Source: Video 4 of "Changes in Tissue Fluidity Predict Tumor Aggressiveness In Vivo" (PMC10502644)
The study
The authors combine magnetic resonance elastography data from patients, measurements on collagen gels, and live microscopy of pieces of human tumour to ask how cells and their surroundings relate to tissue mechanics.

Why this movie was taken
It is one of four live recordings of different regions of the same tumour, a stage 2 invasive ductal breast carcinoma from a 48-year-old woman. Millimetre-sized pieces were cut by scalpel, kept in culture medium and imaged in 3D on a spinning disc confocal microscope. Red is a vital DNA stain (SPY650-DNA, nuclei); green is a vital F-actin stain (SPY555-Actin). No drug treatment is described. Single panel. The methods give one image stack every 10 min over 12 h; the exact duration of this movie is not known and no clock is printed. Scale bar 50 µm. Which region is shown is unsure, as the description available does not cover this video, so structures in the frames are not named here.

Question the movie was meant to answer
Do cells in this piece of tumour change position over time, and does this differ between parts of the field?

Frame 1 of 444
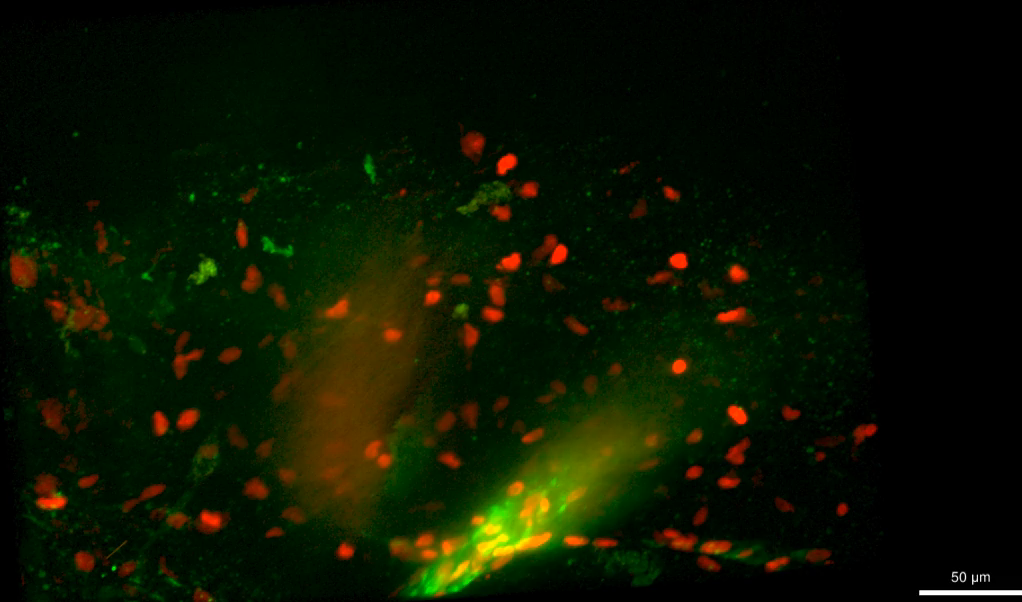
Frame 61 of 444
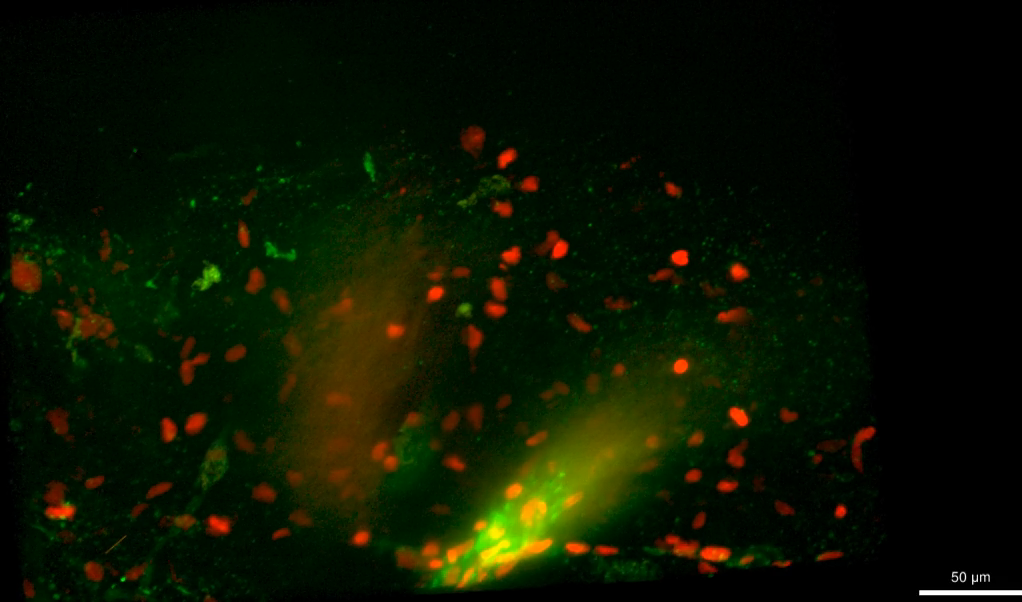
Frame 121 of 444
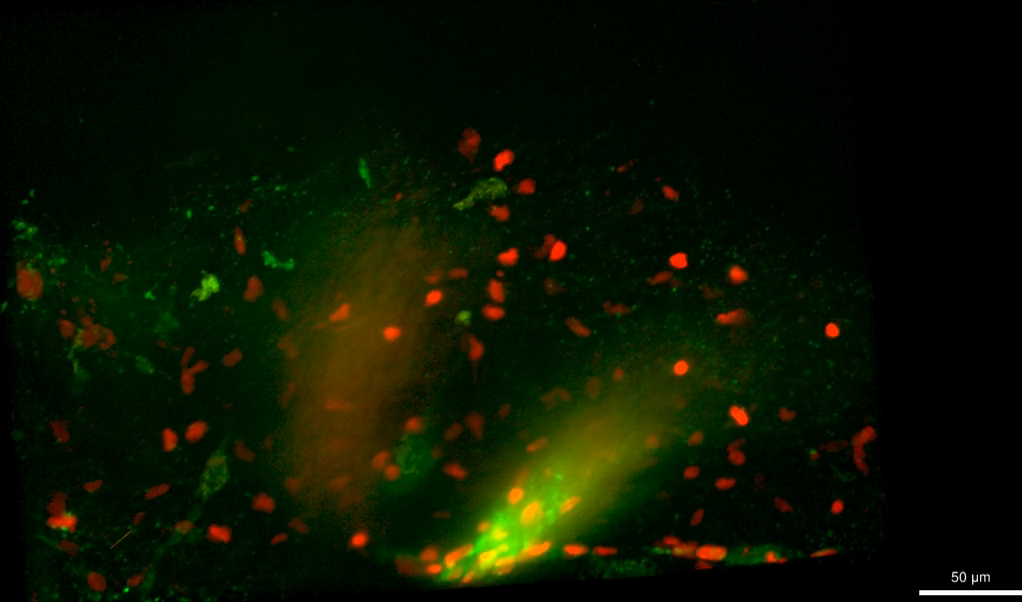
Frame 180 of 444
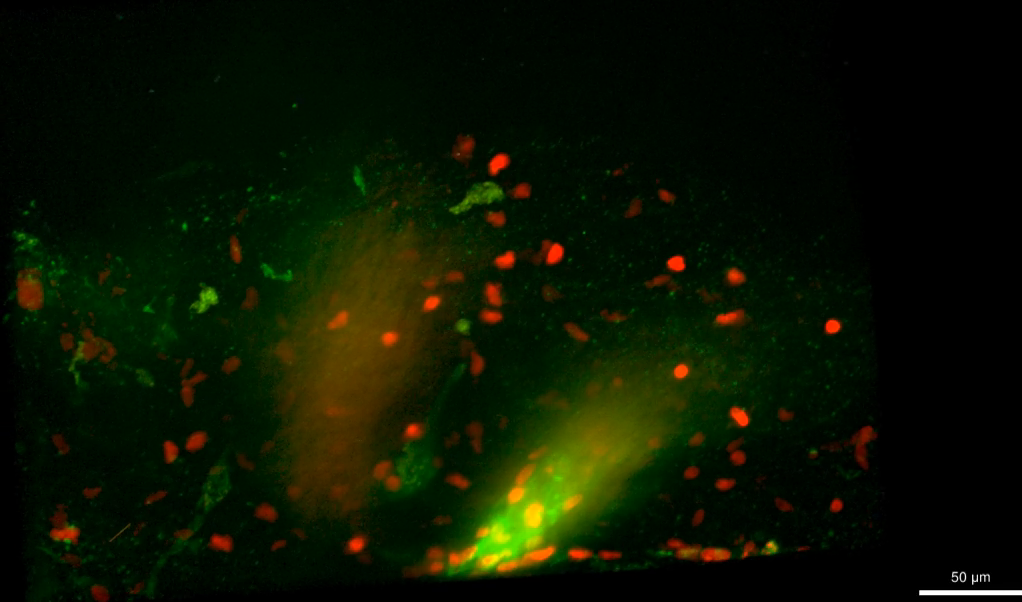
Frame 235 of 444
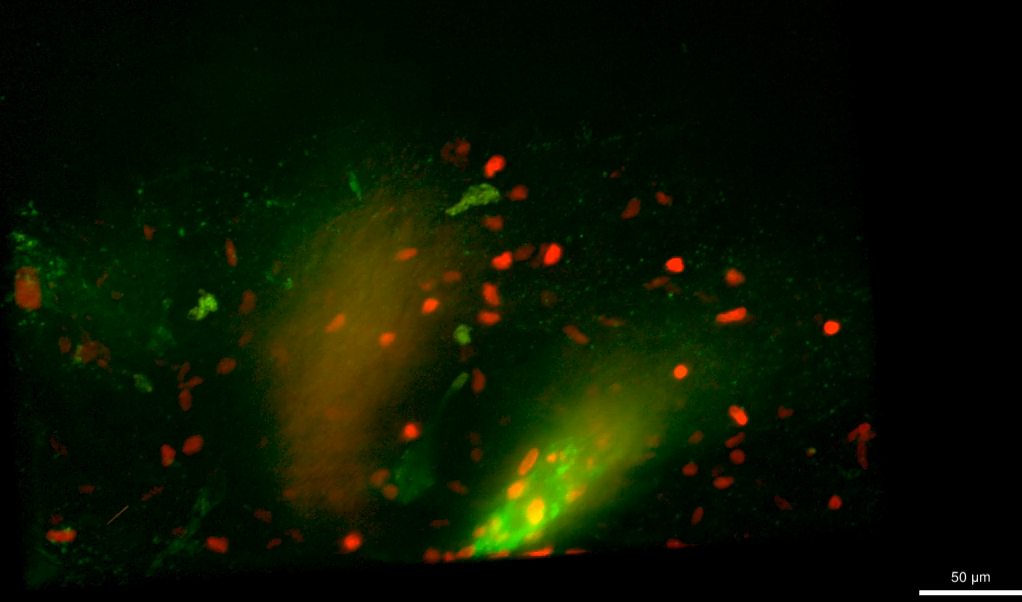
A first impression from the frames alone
Close neighbours slip past each other, and several cells that move are also those that fade, as if two tissue layers slide or tilt. Seen: the paired nuclei at the band's lower edge descend roughly 13-16 µm by about frame 276, and a nucleus in the gap descends similarly by about frame 235. The nucleus directly above the actin-positive cell body, only some 20-25 µm away, descends only a few micrometres. The descending nuclei fade while the nearly fixed one brightens. Inference: this is strong local shear in projection, hidden by a regional average. It could mark a sliding plane between stromal layers at different depths, or a rigid tilt, which also gives depth-dependent displacement. The fragment is an exception because it descends without fading. The wedge's slide may partly belong to this shear.

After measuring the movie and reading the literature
Nuclei share one direction of relative sliding
In a piece of breast tumour stroma described as static, neighbouring nuclei drift up to about 24 µm apart within about 7 hours, along one shared direction across the field, which fits the tissue piece turning and tilting or shearing better than one local slip plane, although depth could not be measured.

Two tests come first because they limit the answer. Depth cannot be read from this projection, so rigid tilt and internal shear cannot be separated. Fading, used as a stand-in for depth, follows motion in the middle and right of the field (rho -0.59, n = 51) but not on the left (rho +0.20, n = 26).

The observation itself is real. By f278 the two paired nuclei descend 17 and 18 µm and the gap nucleus 16 µm, while a nucleus 22 µm from the pair descends 6 µm. All 3 movers fade and the slow one brightens to saturation. Track noise is about 0.15 µm, and the identities hold by eye.

Three measurements change its meaning. First, it is not local: 17% of 99 close pairs separate by more than 8 µm by f242, the largest beside the upper gap; most pairs do not. Second, the 'nearly fixed' nucleus is fixed only by registration. Against a hot-pixel streak that marks the camera frame it travels 25 µm, and the pair 35-37 µm. Third, the motion of 91 tracked nuclei is simple. They turn together by 2.2° in the plane, and what remains lies along one direction: 45 of the 51 nuclei with more than 3 µm of it fall within 30° of that axis. Position in the image predicts it poorly, and one continuous group fits better than two.

The best reading is that the piece of tissue moves as a body, with a part that depends on a hidden coordinate, probably depth. That coordinate and the cause are inferred. A rigid tilt of about 18° in the stated 60 µm stack captures the pair and gap nucleus to about 1 µm, but 35% of nuclei miss by over 2 µm and the fastest, tailed nucleus by 10 µm; its fitted depths do not predict fading. A deeper stack fits with less tilt, and the paper's depth figures disagree. Relative motion grows steadily and its steps do not follow camera-drift steps, although both rise together overall. Migration, at least of the fastest nucleus, may contribute.

Of two testable companion movies, neither shows the one-directional remainder. The paper calls this region inactive or static and, in what I read, does not mention rotation or relative sliding. Uncorrected rotation or shear after translation-only registration is a recognised limit, so this is an example of a known kind. Displacement in this movie should not be read as migration, and 'static' overlooks motion of the tissue itself. The original 3D stacks would decide between tilt and shear.

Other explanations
1. Discrete slip plane between two layers (about 8%). For: neighbours separate. Against: one continuous group preferred, large separations across the field. A thin graded zone, or a mixture blurred by projection, is not excluded.
2. Active migration as main cause (about 15%). For: the fastest nucleus has a tapering tail, moves 27-32 µm and misfits a rigid body by 10 µm; off-axis scatter 1.4 µm exceeds tracking noise; fading is unrelated to motion on the left; position predicts little. Against: 45 of 51 large residuals share one axis, and the actin-positive fragment moves the same way. Migration along aligned fibres could also give one axis and was not tested, as no fibre image exists.
3. Smooth in-plane tissue flow (about 4%). Against: no gain from smooth fields. For: weak short-range structure, R2 0.15, partly from touching nuclei.
4. Registration, display or tracking artefact (about 3%). Uniform translation cannot separate neighbours; shear steps are uncorrelated with drift steps (r 0.18, p 0.27), although the cumulative curves correlate (r 0.95).
5. Bleaching as the cause of fading: probably a large share, since 49 of 77 unsaturated... nuclei on both sides of the axis fade; it does not explain the 8 that brighten.

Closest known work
Nearest: PMC10022679 (Fast4DReg; passages opened) compares drift tools including Correct 3D Drift and says its own tool handles translation only, not rotation, scaling or shearing, which 'should not be required' for most time courses. Same: translation-only correction and its limit. Left as new: a measured example in one human tumour explant, 2.2° rotation plus one-directional relative sliding. That Correct 3D Drift is also translation-only is established knowledge, not read here.
PMC7648088 (passages opened): collective fascia fibroblast movement contracts skin-fascia explants, absent in upper skin layers. Differs: wounded mouse skin, directed swarming.
PMC11078555 (same group; passages opened): breast and cervix tumour explants in collagen, matrix contraction. A possible force source; no depth shear in the passages read.
PMC7576353 (search opening only): sample drift as an obstacle in Drosophila explant imaging.

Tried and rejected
In-plane affine motion alone: leaves 5.1 µm RMS. Smooth in-plane fields up to degree 4: no gain. Two groups: not preferred. Drift-coupled shear: steps uncorrelated, cumulative curves correlated. Fading as a depth proxy: fails on the left, n = 26. Rigid-fit depth against fading: no relation. My first version said displacement is unrelated beyond 12 µm; narrowed to weak, since pairs 12-45 µm apart (n = 298) do not differ from shuffled data (p = 0.15), pairs under 12 µm (n = 12, possibly double detections) agree, and the Gaussian process finds R2 0.15. Lost and newly seen nuclei as a tilt test: too weak. Video 3 tracking failed. The wedge is only partly tested: saturated nuclei, two tracks moved -1.8 and 2.1 µm in y by f278.

